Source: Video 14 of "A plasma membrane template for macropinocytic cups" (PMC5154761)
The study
The authors image Dictyostelium amoebae to ask how cells organise actin and its regulators when they form macropinocytic cups, the cup-shaped membrane extensions that take up fluid. Much of the work uses axenic laboratory strains, which have lost the RasGAP NF1; wild-type strains such as NC4 retain it.

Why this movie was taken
It examines a wild-type cell for comparison with the axenic strains. It is a detail of a vegetative (growing) NC4 cell, with no drug treatment stated, imaged by spinning disk microscopy. Top left, red: PIP3 marker. Top right, green: marker for the SCAR complex, an activator of Arp2/3-driven actin polymerisation; much of this complex is normally cytosolic. Bottom left: overlay of both. Bottom right: labels at the start, and the clock. The exact reporter constructs are not given in the caption. Signals from different parts of a small structure can be superimposed in the focal plane. Scale bar 4 µm; 180 frames, clock 00:00 to 02:59 (read as min:sec, so about 1 s per frame).

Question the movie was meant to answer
In a wild-type cell, where and when do the PIP3 and SCAR markers appear at the cell membrane, and how are they arranged relative to each other during macropinocytosis?

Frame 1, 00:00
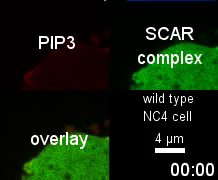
A growing NC4 amoeba is the subject, and only part of it lies in view. To drink fluid, a Dictyostelium cell raises a circular ruffle from its surface and closes it into a vesicle. Work on axenic strains indicates that active Ras and PI3-kinase build a patch of PIP3 in the plasma membrane, and that the SCAR complex gathers around the patch's edge, where Arp2/3-driven actin polymerisation would push up a rim while the centre stays behind as the cup's base. NC4 retains NF1, a RasGAP that switches Ras off and probably keeps such patches small. The movie asks whether this wild-type cell still places SCAR around PIP3.

At this moment most of the cell edge is quiet. The SCAR complex is largely a cytosolic reserve, filling the cytoplasm except for small dark gaps, probably vesicles or other organelles. The PIP3 marker is faint in the cell body but concentrated at one small protruding corner, so PI3-kinase signalling is probably already active there. SCAR is at most slightly enriched at that corner, where a small notch indents the edge. This could be a nascent or closing cup, or simply a pseudopod or folded membrane; one frame cannot tell, and a structure this small may superimpose rim and base.

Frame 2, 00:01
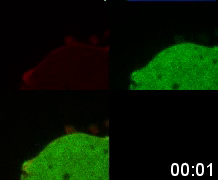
The PIP3 patch at the protruding corner persists over this second and looks slightly stronger, so PI3-kinase signalling there is probably sustained, though one second of change is too little to call growth. SCAR still shows no clear band at the membrane. The cytoplasm on either side of the notch might be the two lips of a small cup cut in section, but the notch has neither deepened nor closed, so a fold remains possible.

With the labels gone, the rest of the cell edge can be read. The PIP3 marker traces a thin, faint line along the plasma membrane, which could be low basal PIP3 or weak binding of the reporter, while SCAR stays even up to the edge. PIP3 signalling is therefore strongly local. The roughly 1 µm bodies just outside the cell, brighter in the PIP3 channel than in the SCAR channel, could be food bacteria or parts of protrusions crossing the focal plane.

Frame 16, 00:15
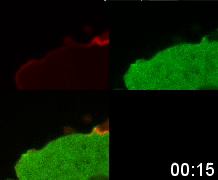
The cell has started a second, stronger PIP3 domain on its upper edge, and there the SCAR complex now sits beside PIP3. PIP3 rose from about 00:06 along a stretch cut off by the field edge. By 00:13 a short projection with SCAR at its tip stood at the visible margin of this patch, while PIP3 lined the hollow beside it. This fits a cup with SCAR driving Arp2/3 at the rim and PIP3 at the base, though only one side is visible. One of the small bodies beside the cell merged into the hollow around 00:12–00:14. The haze there could be that body or an out-of-focus wall, so phagocytosis is a real alternative to drinking.

The first patch took another course. Its original notch was gone by 00:03, which favours a transient fold. PIP3 then spread along a shallow hollow, with SCAR spots at its inner shoulder around 00:06–00:08, but by 00:15 it had faded to a thin line over a broader, rounded lobe. No vesicle appeared, so this was probably an abortive cup or a pseudopod.

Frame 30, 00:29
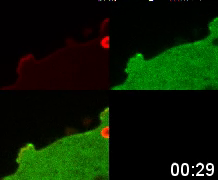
The cell has probably closed its upper cup into an internal vesicle. By 00:20 PIP3 had extended from the base around the hollow while cytoplasm, with SCAR at its outer edge, rose over it. By 00:24 PIP3 formed a compact, bright, ring-like outline with cytoplasm above it, rounder by 00:29, with no SCAR band around it. This fits rim-driven closure, after which PIP3 stays on the sealed membrane and SCAR is lost. The field edge hides half the ring, so an opening beyond view or a swallowed particle remains possible. The lobe above carries weak PIP3 and a slight SCAR edge.

The left lobe, which I had called probably abortive, has become active again. Its lower flank drew inward as a knob pushed out, with PIP3 along its outer face. By 00:29 SCAR is strongest at the upper corner, with a weaker spot at the lower one, hinting at SCAR flanking PIP3. The face is still convex, so this could be a pseudopod or an early cup.

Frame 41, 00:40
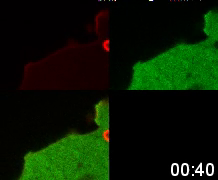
The cell is giving up its left lobe while building a new active face on the lobe above the vesicle. On the left, both SCAR spots had faded by about 00:33 and the PIP3 face weakened. SCAR flared briefly at the upper corner near 00:36, but protrusion did not resume. By 00:40 the whole flank had drawn inward, leaving a low corner with faint PIP3. No hollow or vesicle formed, so this was a failed cup or a pseudopod. Loss of actin assembly, perhaps with myosin II contraction, could explain the retraction.

The upper lobe widened, and SCAR appeared in patches along its outer face from about 00:36. PIP3 now lines this face too, with SCAR most evident near its upper corner. The two largely overlap, so a SCAR rim around PIP3 is not yet resolved.

The ring below keeps strong PIP3 without a SCAR band and shows a clearer dark lumen, supporting a sealed vesicle, though the field still cuts it.

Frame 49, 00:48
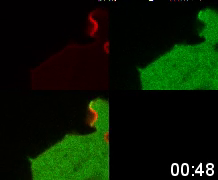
The upper lobe's face has become a cup, and here the cell shows SCAR flanking PIP3 most clearly so far. By 00:43 SCAR marked the upper and lower corners while PIP3 strengthened between them. The corners then advanced as the middle stayed behind, leaving a hollow lined by bright PIP3 by 00:48. SCAR remains clearest at the upper lip, where it partly overlaps PIP3, and is weaker at the lower one. Probably Arp2/3-driven assembly is extending the rim around a non-protruding base.

The lobe had also reached one of the roughly 1 µm bodies outside the cell: the body hardly moved while the face advanced on it, touching it by about 00:42, and it then merged with the signal at the lower lip. The haze in the hollow is brighter than the body was, so an out-of-focus side wall probably contributes, but the cup may be taking up a particle, perhaps a bacterium, rather than only fluid. The cup is still open.

The ring below has dimmed, as expected if phosphatases are removing PIP3 from a sealed vesicle, though it may be leaving focus.

The left flank kept retracting. A thin spike appeared at its corner around 00:47, visible in the SCAR channel without PIP3 enrichment: perhaps a filopodium or retraction fibre. A SCAR spot flickered at the mid-edge shoulder near 00:45 without a PIP3 patch, less than 1 µm from another attached body, so contact there could have triggered it.

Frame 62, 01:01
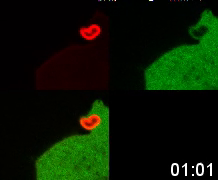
The cell has closed its upper cup, probably into a macropinosome. Around 00:50–00:52 both lips curled outward and toward each other, with small SCAR spots at their tips and PIP3 lining the hollow. The upper lip's PIP3-coated wall folded inward, leaving the hollow two-lobed by 00:56. The lips met by about 00:57, with SCAR still concentrated at the outer junction. By 01:01 that enrichment had faded, leaving a thin cytoplasmic wall around a continuous, brighter PIP3 outline about 2.7 by 1.9 µm. This supports rim-localised actin assembly driving closure, with SCAR released afterwards while PIP3 persists. The lumen excludes cytoplasm and shows no distinct particle, but glare from the bright outline could hide the small body met earlier, so phagocytosis is not excluded, nor is an opening outside this plane.

The older ring drifted inward and appeared almost whole at 00:50, strengthening the case for a sealed vesicle. Its signal was nearly gone by 00:52, through PIP3 loss or departure from focus.

SCAR also flared in a tiny bump on the mid-edge near 00:52–00:54 and at the narrowing upper tip near 00:57–00:59, both without matching PIP3 patches. Small protrusions can therefore probably recruit SCAR independently of a PIP3 domain.

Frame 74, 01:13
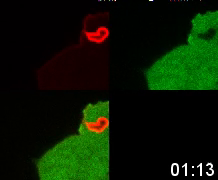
The cell is drawing its new macropinosome inward while rebuilding an active face over it. Cytoplasm now fills in outside the vesicle, and the PIP3 outline stays bright more than 10 s after the lips met, with no SCAR coat around it. This fits PIP3 outlasting SCAR on the internalised membrane. The vesicle has narrowed at its outer end into a comma shape, probably squeezed by the surrounding cytoplasm or still slack after closure. By 01:13 that tapered end lies very near the surface, so a residual connection cannot be ruled out.

The narrow upper tip recruited SCAR strongly from about 01:03 to 01:07 without matching PIP3, then broadened into a blunt lobe, probably through Arp2/3-driven protrusion. PIP3 rose along its edge only afterwards, weakly at 01:09 and more clearly by 01:13. SCAR now sits in patches at the lobe's upper corner and on a small bump below, with faint PIP3 between them. This could be another cup starting, but no hollow has formed and a pseudopod is equally possible.

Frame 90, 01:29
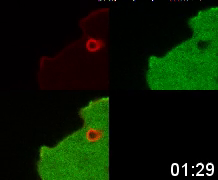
The cell is rounding up its macropinosome, which stays linked to the surface well after the lips met. The tapered end lay against the surface until about 01:21. The vesicle then became a compact ring, with a thin PIP3-bearing line still running from it to the surface cleft at 01:24–01:28. In Dictyostelium cells with and without NF1, new macropinosomes have been seen to hang on thin PIP3-marked tethers, which can last 10 s or more before breaking (PMC7614961). The line fits such a tether, though a seam between apposed lips is also possible, so final scission may have come well after lip contact. By 01:29 the ring is dimmer and the line short and faint, consistent with PIP3 turnover and separation. The lumen's section has shrunk, through fluid loss, rounding or tilt out of plane.

The bump on the outer face was absorbed by about 01:21, so that possible cup failed. The upper lobe broadened instead, with small SCAR patches along its weakly PIP3-lined edge.

The left flank has restarted. SCAR peaked at a new knob's tip and outer face near 01:26, and PIP3 strengthened there by 01:29 as SCAR weakened. SCAR again seems to lead PIP3, which suggests a pseudopod or an early cup.

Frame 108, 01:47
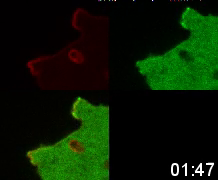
The cell is running two active faces at once, and each briefly places SCAR at the corners of a PIP3 domain. On the left, SCAR led again: it peaked at the knob's tip near 01:32, then extended a small hook by 01:38. PIP3 brightened behind it, and by 01:44 lined a shallow hollow with SCAR strongest at the upper lip. By 01:47 SCAR had weakened, while PIP3 remained on the notched end and spread along the upper edge, so this could be a tiny cup stalling or a pseudopod.

The upper lobe has narrowed to a blunt face with SCAR at both corners and PIP3 between them at 01:47, probably an early cup rim.

The macropinosome is losing its PIP3. It slipped partly out of focus at 01:31–01:32, blurring ring and lumen together, then returned. From 01:34 to 01:46 its lumen was as sharply dark as before, yet its PIP3 was only about two thirds of the level at 01:29, so lipid turnover is likelier than focus alone. It stays close under the bay's edge, within about 0.5 µm at 01:40–01:44, but no PIP3 neck joins it to the surface. Its section lengthened to about 2.7 µm, so tilt or focus explains the earlier shrinkage better than fluid loss. Its two-lobed outline at 01:38–01:46 could be a constricted vesicle or two touching ones.

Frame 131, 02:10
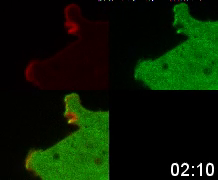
The cell has carved a small new cup out of the lower part of its upper lobe, and its PIP3 domain outlasted a lapse in SCAR at the lip. Up to 01:55 the lobe kept SCAR at its upper tip and along its lower side. By 01:58 the face had dipped between the upper lobe and a SCAR-rich lower lip. PIP3 rose there as SCAR peaked and was bright along the dip by 02:00. SCAR at the lower lip then fell to cytosolic level for about 8 s while PIP3 stayed well above the neighbouring membrane. SCAR returned at the lip at 02:08, and by 02:10 still brighter PIP3 lines a deep, C-shaped hollow, with SCAR brightest at the lower lip's tip and only a small spot at the upper one. A surviving PIP3 domain may thus have guided renewed rim assembly. The early rim guess gains support, though the base formed off-centre. The cup is still open.

The left end flattened with PIP3 across its face and SCAR at both corners at 01:58, but then bulged into a rounded lobe with weak SCAR. Without a hollow, it looks more like a pseudopod or failed cup.

The macropinosome's ring and dark lumen blurred together by 01:55, then a faint PIP3 blob with a shallow dark lumen showed nearby until about 02:00. It probably left the focal plane rather than vanishing, with little PIP3 remaining.

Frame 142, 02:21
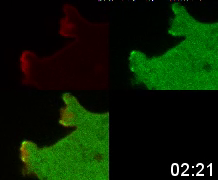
The cell has closed over its small upper hollow, with no proof of a vesicle, and is shaping a wider cup from the same lobe. At 02:12 SCAR-tipped lips converged over a compact PIP3 patch. At 02:13 they joined, leaving a small internal PIP3 spot separate from the PIP3 line on the lobe's surface, and by 02:15 it was only a faint haze. The earlier macropinosome kept a PIP3 outline for tens of seconds, so turnover alone would hardly erase this spot in 2 s. Either a tiny vesicle left the focal plane or the hollow's base flattened or folded out of it; no lumen was resolved to decide.

PIP3 then lined the lobe's flat face, with SCAR mainly at its corners. By 02:21 the middle lags behind both lips, SCAR marks the upper tip and lower lip, and hazy PIP3 has returned between them, probably a sloping cup wall.

The left end, which I judged a pseudopod or failed cup, now looks more like an early cup: SCAR gathered at its upper corner from 02:14, and by 02:21 spots at both corners flank strong PIP3. Its hollow is still slight at best.

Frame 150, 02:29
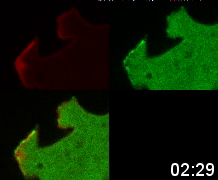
The cell's left cup extended its upper lip, but the upper cup flattened without producing a vesicle. On the left, a thin projection rose within about 2 s from the SCAR-marked corner, with SCAR brightest at its tip and PIP3 behind it. It is probably a section through a sheet-like rim pushed out by Arp2/3-driven actin, rather than a filopodium, because its base then filled with cytoplasm into a broad wedge. By 02:29 SCAR spots and PIP3 overlap along its outer face, so the earlier corner-only pattern has loosened. The central PIP3 patch shrank to a haze at the left corner, perhaps a sloping wall or collapsing fold; no ring marks a sealed vesicle.

On the upper lobe, PIP3 haze faded by about 02:25 as cytoplasm bulged into the hollow and SCAR weakened at the lower lip. PIP3 now forms only a thin line there, consistent with a failed cup.

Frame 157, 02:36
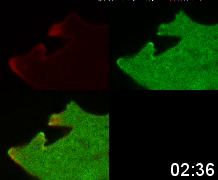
The cell is protruding from both active lobes again, and briefly raised a tiny cup on the upper one. On the left, the upper wedge rounded into a knob with SCAR at its tip by 02:32, while the left corner lengthened and gained SCAR. The face between them now lags, like a wide cup, yet it carries only faint PIP3, which now sits mainly on the advancing tips. The early left cup has therefore probably broken into separate protrusions. From 02:34 the knob curled toward the cell body, and SCAR and PIP3 now overlap along its inner side, beside a small notch.

The flattened upper lobe restarted at its lower corner: a SCAR spot and a PIP3 patch appeared almost together by 02:32. At 02:33 two SCAR-tipped lips flanked a narrow notch lined by a C of PIP3, the rim-and-base arrangement in miniature. The notch blurred within about 2 s, leaving SCAR mainly on the lower lip as the corner extended outward. Broad PIP3 with weaker cytoplasmic signal now suggests a thin, sloping sheet, perhaps a continuing cup wall.

These protrusions narrow the bay's mouth, but the bay remains open and lacks a strong PIP3 lining, so nothing yet shows they will enclose it.

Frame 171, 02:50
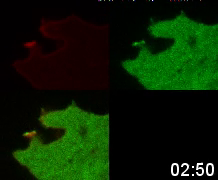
The cell has abandoned most of its last set of protrusions, but has just raised a new one, rich in both PIP3 and SCAR, from the knob beside the bay. The left corner bulged near 02:38 with several SCAR spots over PIP3, then lost both and drew back, so the wide left cup failed. The knob thinned to a spike by 02:43–02:45. Hazy PIP3 appeared beyond its tip at 02:48, and by 02:50 a compact crosswise bar stands there, with SCAR along its outer edge and PIP3 mostly just behind. Such sudden appearance suggests a sheet-like ruffle sweeping into the focal plane rather than a detached fragment.

On the upper lobe, SCAR briefly marked both corners around PIP3 at 02:38. PIP3 then shrank to a spot near the lobe's base and faded by 02:48 as cytoplasm filled in, probably a flattening fold, though a tiny vesicle is possible. A SCAR-tipped point at 02:48 gave way to a blunt lobe. The bay stays open.

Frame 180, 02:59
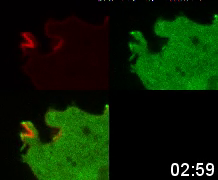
The cell ends the movie with a distinct open cup on the knob beside the bay. The bar first bent into a shallow crescent (02:52–02:54), with SCAR along much of it but strongest at its raised end. Cytoplasm then filled in beneath, supporting a ruffle attached to the cell. By 02:59 two lips flank a V-shaped hollow lined by strong PIP3, with SCAR mainly at the lip tips. Overlap thus resolved into rim and base, probably as Arp2/3-driven assembly advanced the lips.

The facing corner of the upper lobe briefly put out a small SCAR-rich curl at 02:51, nearly spanning the bay's mouth toward the bar, but it was gone by about 02:54 and the bay stayed open. PIP3 rose along the bay's inner wall from about 02:54, joined by a small SCAR spot at 02:55. This could be a new cup starting, but no rim has emerged. On the far side of the upper lobe, at the field edge, another projection rose from about 02:56 with strong SCAR and increasing PIP3. The left corner drew back, leaving thin projections with SCAR signal but little PIP3, perhaps retraction fibres or filopodia.

This NC4 cell therefore repeatedly places SCAR around PIP3, though the arrangement is transient, many attempts fail, and SCAR also appears without PIP3.

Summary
A growing NC4 cell drinks by raising a rim around a patch of membrane and closing it over fluid. In axenic strains, active Ras and PI3-kinase define the patch with PIP3, and SCAR drives Arp2/3 actin assembly at its edge. Here most SCAR stayed cytosolic, and both markers concentrated at a few local sites.

The upper edge built a PIP3 domain from 00:06, and by 00:29 it had probably become a vesicle, though the field cut it off. A second cup opened there by 00:48. Its lips met around 00:57–01:01, enclosing a space about 2.7 µm long, but a thin PIP3-bearing line still ran to the surface at 01:24–01:28, so final separation may have come later. The resulting macropinosome had no SCAR coat and lost more than half its PIP3 between 01:06 and 01:46 while its lumen stayed sharp, then left focus. Small bodies, perhaps bacteria, merged into both cups as they formed, so particle uptake is not excluded.

Later attempts, including a deep cup at 02:10 and the left face at 02:21, left no clear vesicle, though the 02:10 cup's lips joined at 02:13. At 02:59 a new cup was still open.

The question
The movie answers this partly. PIP3 appears as local membrane domains that line cup hollows and stay on the internalised vesicle (01:29). SCAR appears mainly at the lips flanking PIP3, most clearly at 00:48, 00:50–00:52, 02:10, 02:33 and 02:59, with spots at both corners of the left face at 02:21. In the cup followed through closure, it fades as the lips join.

The arrangement is transient. The markers overlap on some faces (00:40, 02:29), where rim and base may be superimposed, and SCAR sometimes appears without PIP3. One plane shows lips rather than a whole ring, only one cup was followed well through closure, and a single cell cannot establish how wild-type and axenic cells differ.

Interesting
1. The two markers have no fixed order. SCAR came first or alone at the upper tip (01:03–01:13) and left knob (01:26–01:32), but PIP3 persisted through about 8 s without SCAR at the upper lobe's lower lip (02:00–02:07), where SCAR then returned and a cup deepened. Protrusion may start independently, while a PIP3 domain keeps a site ready for a rim. Confidence is moderate, because weak or out-of-plane signal could be missed. Fast volumetric imaging with an active-Ras reporter, with and without PI3-kinase inhibition, would test this.

2. The PIP3-bearing line at 01:24–01:28 suggests that lip contact and membrane scission are separate steps, over 20 s apart. Tethers lasting 10 s or more are known from axenic cells and from DdB, an NC4 derivative with intact NF1 (PMC7614961). Confidence is moderate, because the line could be a seam between already sealed membranes. A brief pulse of extracellular fluid dye or a membrane-impermeant quencher would show when the lumen becomes inaccessible.

3. The left and upper lobes became active repeatedly, and many attempts failed. Local memory, an excitable network with a recovery period, or contact with particles could explain this; chance or focus could too. In earlier work fewer than 10% of wild-type macropinocytic ruffles exceeded 2 µm at closure, against half in NF1 mutants (PMC4374526), so the cup followed here may be unusually large. Confidence is low from one cell. Tracking whole surfaces of many NC4 and NF1-null cells, with and without bacteria, would test site reuse and compare patch size and closure success.

